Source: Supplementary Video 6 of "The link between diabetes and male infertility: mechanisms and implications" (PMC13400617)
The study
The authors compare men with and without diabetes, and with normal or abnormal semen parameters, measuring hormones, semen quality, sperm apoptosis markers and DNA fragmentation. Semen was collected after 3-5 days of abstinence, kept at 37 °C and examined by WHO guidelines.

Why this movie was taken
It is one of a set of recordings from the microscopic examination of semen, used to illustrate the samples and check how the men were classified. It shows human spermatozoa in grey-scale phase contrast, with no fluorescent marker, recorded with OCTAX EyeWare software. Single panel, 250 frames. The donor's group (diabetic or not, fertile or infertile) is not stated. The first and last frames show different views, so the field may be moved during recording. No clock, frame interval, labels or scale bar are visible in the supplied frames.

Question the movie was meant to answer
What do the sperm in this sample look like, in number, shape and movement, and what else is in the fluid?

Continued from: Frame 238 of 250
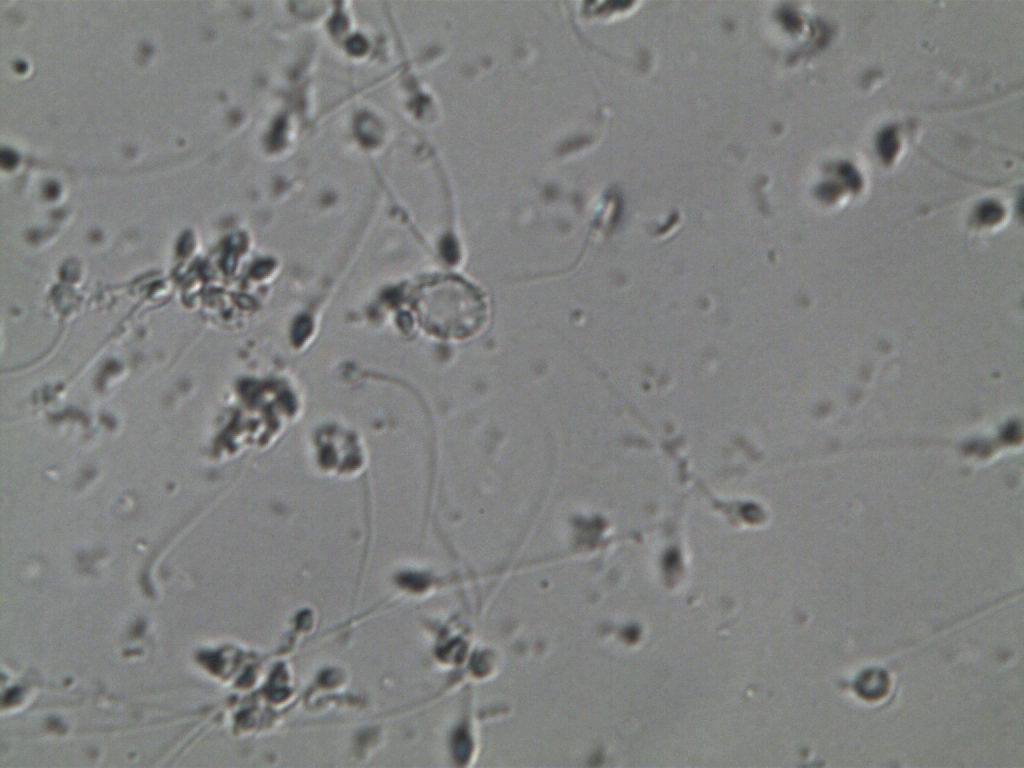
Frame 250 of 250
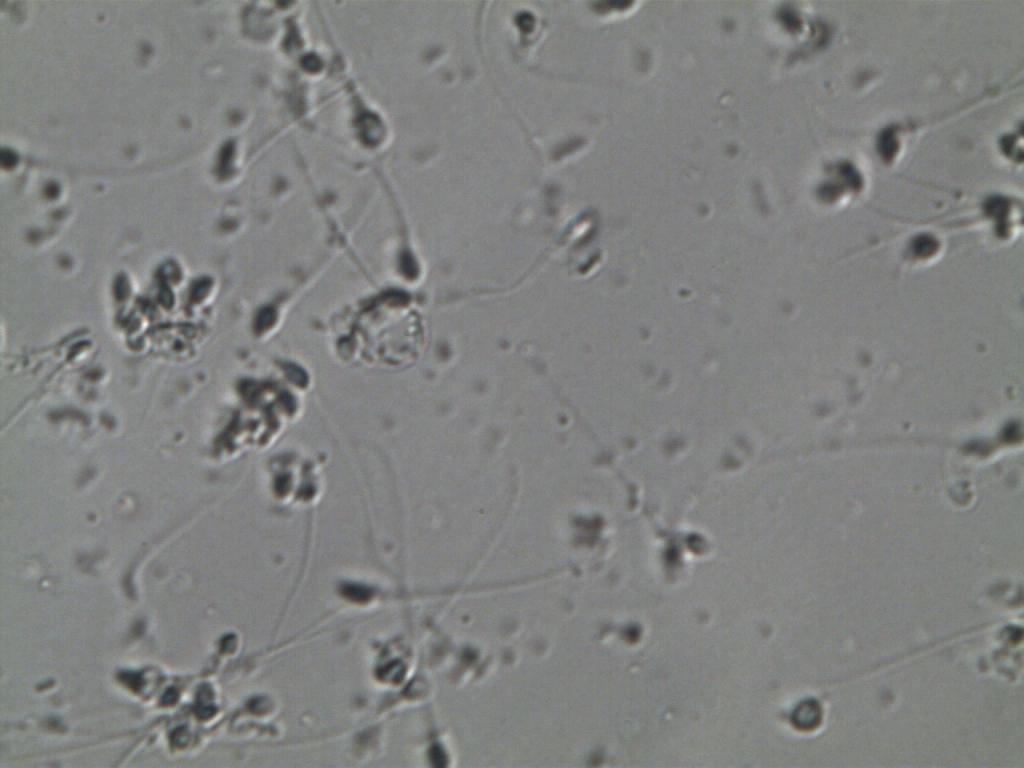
The sperm with the changing flagellum gives its clearest beat, then meets an obstacle. Its head jerks from side to side across its path by up to two-thirds of a head length from one frame to the next, and the proximal tail tilts with it, while neighbouring heads glide smoothly. Dynein-driven beating fits, and it may be faster than these frames can follow. The head outpaces nearby drifting cells, then stops advancing and quietens once it reaches the settled granular mass, perhaps caught there, though overlap is possible. It changes from a pale disc to a dark oval, probably by rolling or a depth change. Its net travel hardly exceeds the drift.

Flow also revises several contacts. The large round cell slides past the still dark body without catching, and the sperm at its upper rim falls behind by over half a head length, so I overstated that adhesion. The small ring-like body still travels with it. The fibrous strand and its pointed head pull away from the upper cluster, which keeps its own heads together. The recording ends with plentiful, partly agglutinated sperm, nearly all passive, with one convincing beater in each field; diabetic status cannot be read from this.

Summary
Sperm swim when ATP-driven dynein slides the axonemal microtubules and bends the flagellum. In this sample, fluid flow moved nearly every cell instead, and one sperm in each field beat without clear progress. In the first field, most sperm kept their flagellar curves; some held still while others crept with the fluid, until the slide moved (frames 1-24). Suspended cells then drifted past settled ones (frames 56-139), and flow pulled apart several apparent contacts, exposing them as overlap. One free sperm with a swollen neck rocked its head through roughly 20 degrees, about every four frames, wherever it could be followed (frames 1-18 and 38-139), while drifting tail first.

A new field appeared at frame 140. From there a second sperm repeatedly reversed its tail curvature, and its head jerked from side to side between frames (207-211, 239-247). Its head gained two to four head lengths on a large round cell by frames 185, 206 and 238, but this was partly head swing, and other drifting material travelled as far. By frame 250 it had stopped against a granular mass. A possible further beater near frame 238 remained unproven. Compact clusters partly survived the flow, while the large round cell lost pace with a sperm at its rim.

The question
The movie answers the question partly. Sperm are plentiful, and many lie in clumps (frames 1, 120, 250), but concentration cannot be given without a scale or chamber depth. Shape is mixed: oval heads sit among tapered or irregular ones, some with neck swellings or rounded envelopes (frames 1, 158), though tilt, overlap and refocusing prevent a formal count. Motility looks very poor: two convincing beaters, both best called nonprogressive. In a companion recording from the same paper, swimming sperm advance about half a head length or more per frame; neither beater here sustains that, if the frame rates match. The fluid also holds granular aggregates, small particles, large round cells (frames 1, 185, 250) and probably an air bubble (frame 158). Cell types, vitality and the donor's group cannot be determined.

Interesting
Compact clusters keep heads together around a shared core despite flow (frames 158, 238, 250). This could mean antibody-mediated agglutination, or binding by mucus or cell remnants. I am fairly sure some adhesion is real, but unsure of its cause. A mixed antiglobulin reaction or immunobead test would probe antibodies; DNA and acrosome stains would confirm that the dark bodies are sperm heads.

Two sperm beat among still flagella, yet neither clearly swims (frames 1-139 and 140-250). Limited ATP, damaged axonemes, retained neck cytoplasm or a cooled preparation could explain this. I am confident of the beating, but not of the reason. Human sperm have been recorded beating near 20 times a second [PMC5680276], so these frames may undersample the beat. Timed high-speed recording at 37 °C, vitality staining, ATP assay and reactivation of demembranated sperm with ATP would separate these.

Several sperm have a swollen neck, a paler lobe or a rounded envelope beside the head (frames 1, 158, 163). Excess retained cytoplasm, which other work links to oxidative stress and impaired function [PMC3551780], or a coiled tail could look like this. My confidence is low to moderate. Papanicolaou staining, tubulin labelling and an osmolality check would help.

